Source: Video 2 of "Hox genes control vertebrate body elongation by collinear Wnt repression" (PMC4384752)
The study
The authors use cultured chicken embryos to study what sets the pace of body axis elongation and somite formation, combining time-lapse imaging with electroporation of genes into the precursors of the paraxial mesoderm (the tissue that forms somites).

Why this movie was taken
It is part of the basic description of normal, unmanipulated development. Three wild-type embryos grown ex ovo are shown side by side, labelled by somite stage (ss): 15–17 ss (left), 20–22 ss (middle), 25–27 ss (right). Bright-field only, no fluorescent marker; ventral view, anterior up. Each picture is assembled from several merged fields and focal planes (10x objective) and registered to correct for drift. The methods give one frame every 6 min; the printed clock runs from 00:01 to 02:43, read as hours:minutes. No scale bar is given. In the study, elongation is measured as the change in distance between a formed somite and the node.

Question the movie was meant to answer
How does the body axis change over the same period at each of the three stages, and do the stages differ?

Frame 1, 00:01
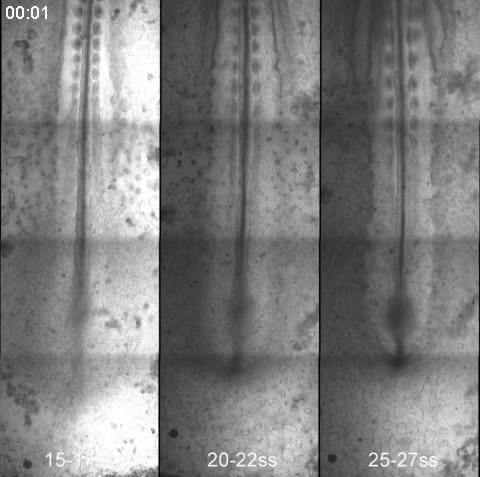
Each embryo is building its trunk from head to tail. At the rear, axial and paraxial precursors in the node, the remnant of the primitive streak and the forming tail bud add new tissue. Paraxial cells leave this zone to enter the presomitic mesoderm (PSM), whose anterior end buds off somites. In chick, a segmentation clock of about 90 min sets that rhythm, while posterior FGF and Wnt signalling keeps PSM cells immature and motile. Elongation depends on how precursor supply and cell movement feed the PSM, so its pace need not match that of segmentation. The movie tests whether that pace changes with stage. At 90 min per pair, its 2 h 42 min leave time for only one or two new pairs.

All three embryos are partway through this process: paired somites flank the dense midline of neural tube and notochord, and unsegmented PSM runs from the last somites toward the tail. The posterior ends differ. At 15–17 ss the midline fades into a diffuse streak region, whereas at 20–22 ss, and more sharply at 25–27 ss, cells form a compact swelling, probably the node region condensing into tail bud. One frame cannot show rates; those need node-to-somite distances over time.

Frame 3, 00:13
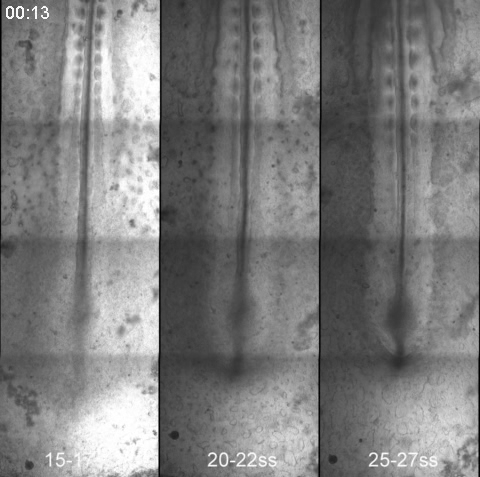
Over these 12 minutes each embryo takes at most a very small step in axis building, as expected for about an eighth of a 90-minute segmentation cycle. No new somite pair clearly separates from the PSM. The distance from the last formed somites to the node or swelling grows by about a tenth of a somite length at 15–17 ss and 20–22 ss, and by slightly less at 25–27 ss. This is what slow addition from the posterior precursors would give, but it is barely above the tracking error. Small sideways shifts of the 15–17 ss and 20–22 ss axes move the tissue as a whole, so they are not growth.

The near-stillness does not mean the tissue is idle. In other work on chick, PSM cells move and exchange neighbours continuously, and the clock cycles through gene expression before a furrow appears; unlabelled bright-field at this scale shows neither. An interval this short cannot rank the stages. The compact posterior swelling at 25–27 ss and the diffuse streak end at 15–17 ss both persist, which supports a real stage difference in posterior organisation.

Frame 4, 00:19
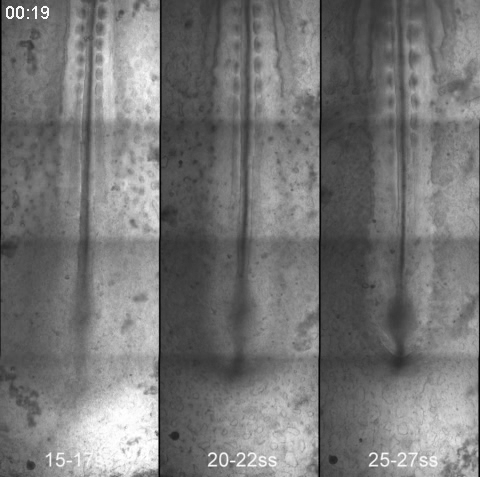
None of the three embryos completes a visible step of axis building in these 6 minutes, about one-fifteenth of a 90-minute segmentation cycle. At 15–17 ss the youngest somites keep the same boundaries and spacing, and no new furrow cuts into the PSM behind them. The whole axis shifts slightly sideways, somites and midline together, so this is residual drift rather than growth. The brightness change beside this embryo is illumination and does not show tissue thinning or clearing.

The node-to-somite distance also stays the same within what can be resolved at all three stages. Any elongation is therefore too small to see over one frame interval, which fits slow, cumulative addition of cells from the posterior precursors. At 25–27 ss a curved border still outlines the rear of the compact swelling, probably the margin of the forming tail bud; its slightly clearer outline could be focus alone. The stages still cannot be ranked.

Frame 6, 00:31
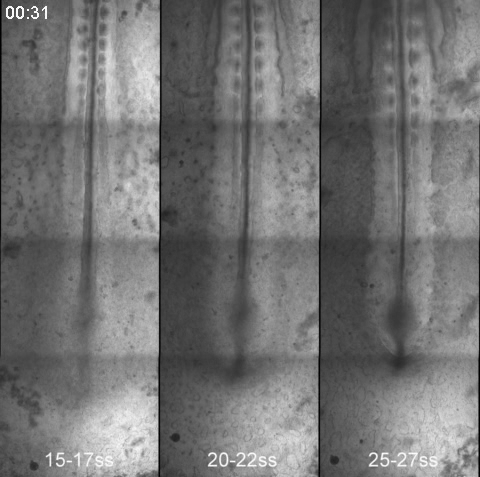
All three embryos are between visible steps of segmentation, since no new somite pair clearly separates in these 12 minutes, but their axes keep lengthening slowly. The node-to-somite distance grows by about a tenth of a somite length at 15–17 ss and 20–22 ss and by about half that at 25–27 ss. Simple bookkeeping sets the scale: to keep the PSM at constant length, posterior growth must replace about one somite length per 90-minute cycle, so around an eighth of a somite length is due over this interval. Faster or slower growth would lengthen or shorten the PSM, but that imbalance must accumulate before it shows.

Since 00:01 the gains add up to roughly a fifth of a somite length at 15–17 ss, a quarter at 20–22 ss and a seventh at 25–27 ss, against a third due. At 25–27 ss, a faint block of paraxial tissue lies behind the clearly formed somites. It was already there at 00:19, so it is probably a somite being shaped rather than a new event. The swelling there stays compact, while the 15–17 ss node region remains a diffuse thickening leading into the streak. The latter embryo's axis again shifts sideways as a whole.

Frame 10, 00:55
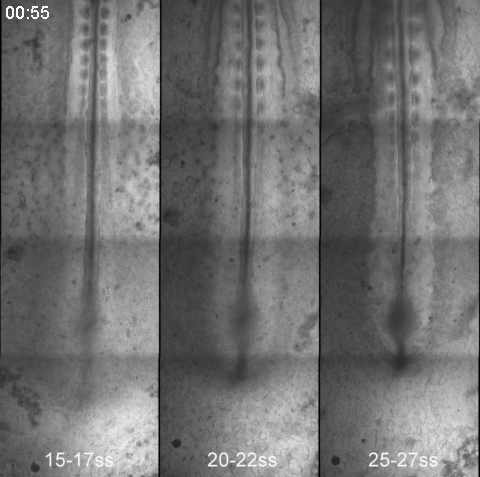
All three embryos are now measurably elongating, and the oldest least. The distance from the formed somites to the node or swelling grows by about a fifth of a somite length at both 15–17 ss and 20–22 ss, close to the quarter due in 24 minutes if posterior growth balances a 90-minute segmentation cycle. At 25–27 ss it grows by about a tenth. The motion is shared differently: at 15–17 ss the node recedes from nearly stationary somites, at 20–22 ss the swelling recedes while the somites move slightly forward, and at 25–27 ss the swelling stays put while the somites move forward. All three count as elongation, because new tissue lengthens the stretch between somites and precursors. The diffuse node makes the 15–17 ss value the least certain.

At 20–22 ss, the block just behind the last clear somites darkens and gains a rounder edge on both sides of the neural tube while its older neighbours keep their contrast. Its cells are therefore probably packing into an epithelial somite rather than coming into focus. At 25–27 ss, the paraxial block noted earlier has a sharper outline on one side, which could be either. Both blocks were already faintly present, so no wholly new pair has appeared at any stage.

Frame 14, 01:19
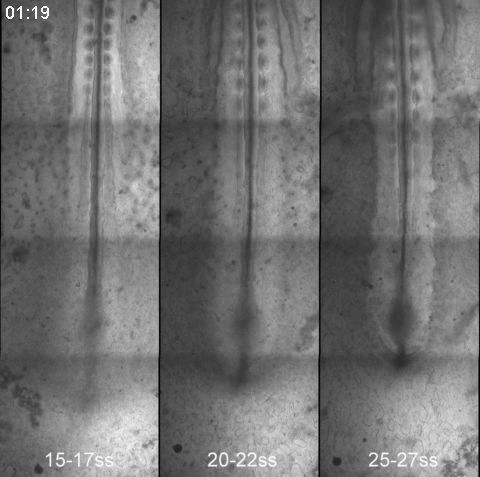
The precursors keep extending all three axes, with 20–22 ss at least level with 15–17 ss. In these 24 minutes the node or swelling separates from the formed somites by about a fifth of a somite length at 20–22 ss, about a seventh at 15–17 ss and about a tenth at 25–27 ss. At 15–17 ss the somites hold their positions and the node and streak end lie farther back; at 25–27 ss the swelling keeps its place while the somites move away from it toward the head. Since 00:01 the gains total just over half a somite length at the two younger stages and about a third at the oldest, against nearly nine-tenths due if growth balanced segmentation. This supports slower elongation at 25–27 ss, in one embryo, but does not separate the two younger stages.

Nearly a full 90-minute cycle has elapsed. At 20–22 ss the block behind the last clear somites is now a compact, rounded somite on both sides, although it was already faintly outlined at the start; the dark seam between merged fields crosses just behind it and could hide the next furrow. At 25–27 ss the block outlined at 00:55 persists as a distinct mass, as an epithelialising somite should. Around that embryo's swelling the pale curved border persists, consistent with a tail-bud margin.

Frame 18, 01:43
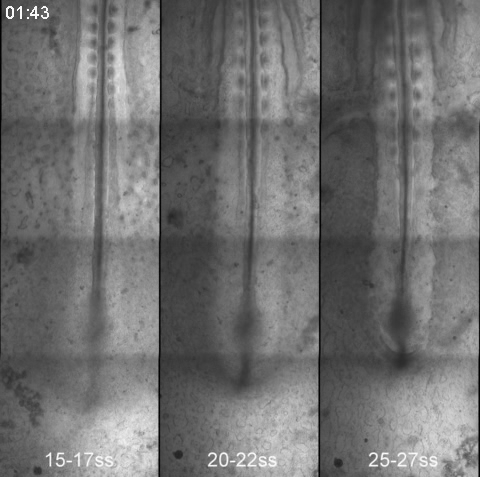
The 25–27 ss embryo is finishing a somite on one side of its neural tube. The paraxial block behind the youngest distinct somite, faint at 01:19, rounds up over successive frames and gains a clear rear border separating it from the PSM; its partner on the other side is only partly outlined. This fits the mesenchymal-to-epithelial transition that closes a somite, when cells polarise around its edge and a furrow forms. At 15–17 ss the block just behind the last clear somite also gains a rounded outline, again more distinctly on one side, and at 20–22 ss the corresponding block is clearer. Better focus may contribute, but the timing suits a roughly 90-minute cycle.

Meanwhile the axis lengthens by about a quarter of a somite length at both 15–17 ss and 20–22 ss, as much as balanced growth requires in 24 minutes. At 25–27 ss the swelling separates from the somites by less than a twentieth. With a somite closing at the front and little added behind, the PSM there is probably beginning to shorten. The curved border behind that swelling sharpens, perhaps as the tail-bud margin begins to fold.

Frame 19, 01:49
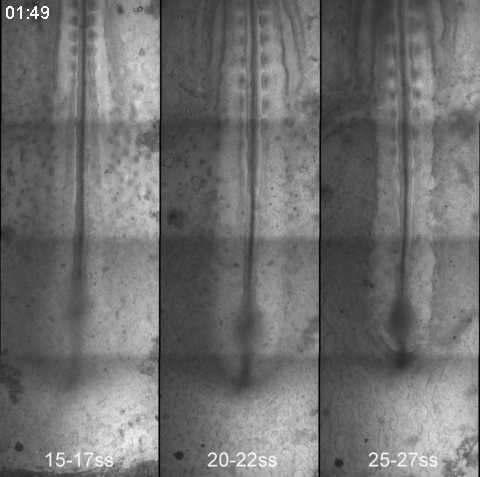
The 15–17 ss embryo makes no visible step of axis building here. It shifts abruptly toward its anterior and to one side by more than a somite length, but somites, midline, node region, streak end and surrounding extraembryonic tissue all move together. The node-to-somite distance is therefore unchanged within error. Only a whole-embryo displacement explains so large a jump in 6 minutes, when balanced growth would add less than a tenth of a somite length.

The youngest paraxial block, outlined at 01:43, is blurred again, along with older somites on the same side. An epithelialising somite should not dissolve within minutes, so focus is the likelier cause, and my earlier reading of a somite being finished is now unsupported rather than disproved.

At 20–22 ss and 25–27 ss, somites and posterior swellings hold their positions. The curved border at 25–27 ss persists without further sharpening, so folding of the tail-bud margin remains a guess.

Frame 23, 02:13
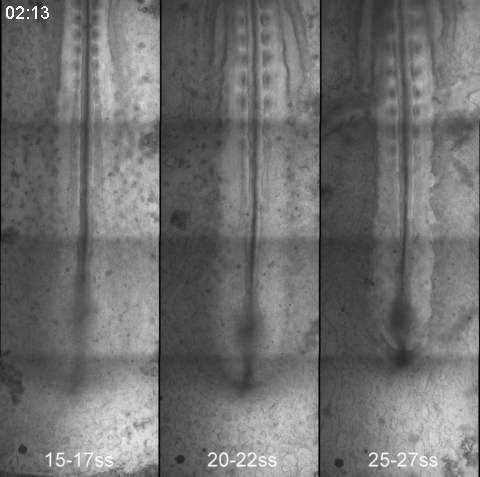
The 15–17 ss embryo is probably closing a somite at the front of its PSM after all. On one side of the neural tube, the youngest paraxial block regains a rounded outline soon after 01:49 and keeps it to 02:13, with a longer, partly outlined block behind it. Such persistence suggests that the blur at 01:49 was focus and revives the 01:43 reading: PSM cells are probably epithelialising, with the next somite still being shaped. The other side is less clear. At 25–27 ss, the block that rounded up by 01:43 keeps its rear border on one side, and its partner on the other side is still only partly outlined.

Posterior supply now differs between the embryos. At 15–17 ss the node region recedes from the somites by about a third of a somite length, slightly more than the quarter due in 24 minutes, although its blurred edge leaves some error. At 20–22 ss the swelling recedes by about a fifth to a sixth. At 25–27 ss the separation scarcely changes: swelling and somites both move slightly toward the head. With segmentation continuing at its front and almost nothing added behind, the PSM at 25–27 ss is probably shortening.

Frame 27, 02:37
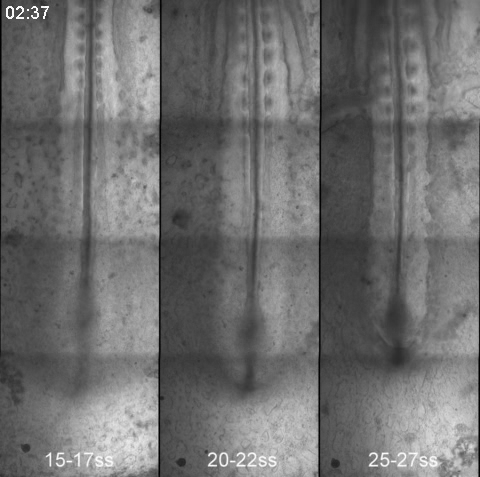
The 15–17 ss embryo goes on lengthening while its front PSM is shaped into somites. Its formed somites keep their spacing and its diffuse node region lies farther back by about a third of a somite length. That matches or slightly exceeds the quarter due in 24 minutes if precursor supply balances segmentation, though the blurred node makes it uncertain. On one side of the neural tube, the youngest block keeps its outline and the longer block behind it is now a little better defined, which supports continuing epithelialisation.

At 20–22 ss the axis lengthens by about half as much. At 25–27 ss the axis shifts sideways as a whole and barely lengthens, yet its segmentation advances: the block that had rounded up on one side now has a rounded partner across the neural tube, with a constriction marking it off from the PSM behind. The pair now looks complete, although better focus may help. A new pair without matching growth from the rear means a shorter PSM, as chick embryos show from about stage HH14 onward, when PSM growth falls behind a still-constant 90-minute somite rhythm (PMC2836991). Slower elongation with age remains the likeliest trend, but it rests on one embryo per stage.

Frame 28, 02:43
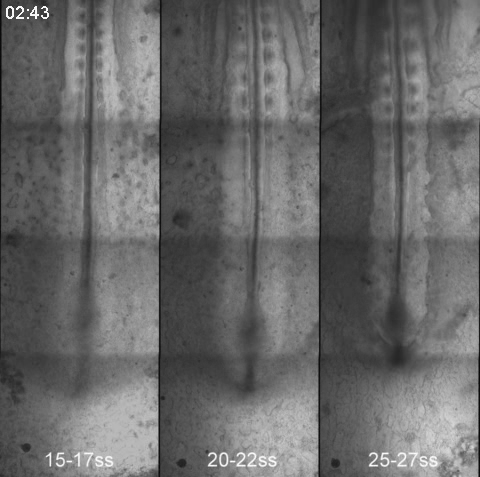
None of the three embryos takes a visible step in axis building over this last 6 minutes, when balanced growth would add only about one-fifteenth of a somite length. At 15–17 ss any further retreat of the node and streak end is within measurement error; the streak's slightly darker end reflects focus and lighting, not newly condensed cells. At 20–22 ss and 25–27 ss the swellings also keep their distance from the somites. No new furrow appears, and the pair completed at 25–27 ss stays rounded on both sides.

The precursors have therefore lengthened all three axes over the movie, but not equally. The node or swelling has separated from the formed somites by about 1.6 somite lengths at 15–17 ss, 1.3 at 20–22 ss and 0.5 at 25–27 ss, against about 1.8 if growth had matched a 90-minute segmentation cycle. Somites are longer in the two older embryos, so the two younger axes grew by nearly the same distance, and the oldest by less than half of it. That would fit a falling supply or motility of PSM cells with age, but bright-field cannot identify the cause, and one embryo per stage cannot establish the trend.

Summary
The chick axis lengthens as precursors in the node, streak remnant and tail bud supply midline and PSM, while the anterior PSM segments. All three embryos do both from 00:01 to 02:43, slightly less than two 90-minute cycles. At 15–17 ss the diffuse node recedes from the formed somites by about 1.6 somite lengths. The whole-embryo jump at 01:49 does not spoil this, because somites, node and streak end all jump by the same amount. At 20–22 ss the swelling recedes steadily, by about 1.3 somite lengths. At 25–27 ss the swelling stays nearly fixed in the field while the somites move anteriorly, and they separate by only about half a somite length, most of it in the first half of the movie. Paraxial blocks that were faint at the start become rounded somites: at 20–22 ss behind the last clear pair by 01:19, at 25–27 ss on one side by 01:43 and on the other by 02:37, and at 15–17 ss mainly on one side. This is consistent with one or two new pairs per embryo.

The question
Largely answered for these three embryos. Over the same period each axis extends from its rear and adds segmented tissue at the front of the PSM. In distance, the 15–17 and 20–22 ss axes lengthen almost equally, assuming the panels share one magnification, and the 25–27 ss axis by a little under half as much. In their own somite lengths per 90-minute cycle, this is roughly 0.9, 0.7 and 0.3, so only the two younger embryos come near the one per cycle that would keep the PSM constant. Elongation has therefore slowed by 25–27 ss; the younger two are too close to rank. Posterior form differs at every time: diffuse streak, elongated swelling with a streak remnant, compact tail bud. One embryo per stage and no scale bar prevent absolute rates or a general trend, the diffuse 15–17 ss node is the least certain landmark, and the movie cannot show the cause.

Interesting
1. At 25–27 ss, segmentation outpaces posterior supply. A somite pair rounds up while the swelling barely separates from the older somites, so the PSM probably shortens. Confidence is moderate, because the block was already faint at 00:01. In other chick embryos the PSM shrinks from about stage HH14 while the somite period stays at 90 minutes (PMC2836991). Tracking electroporated somites, with PSM length measured in several embryos, would test it here.

2. The curved border beside the 25–27 ss tail bud becomes a clearer V by 02:13–02:43, while the dark posterior end moves about a fifth of a somite length closer to the swelling. The displacement makes focus alone unlikely. This could be early tail folding or the margin of the forming hindgut; confidence in either is low. Optical sections or serial histology with an endoderm marker would distinguish these.

3. At 20–22 ss the narrow midline just in front of the swelling keeps its shape and travels back with the swelling. Followed against neighbouring surface tissue instead, the midline that the swelling leaves behind becomes about a fifth narrower. Midline tissue probably narrows as it leaves the precursor zone, rather than along its whole length. Confidence is moderate for the shape, low for the mechanism. Tracking labelled midline nuclei would separate convergence from displacement.

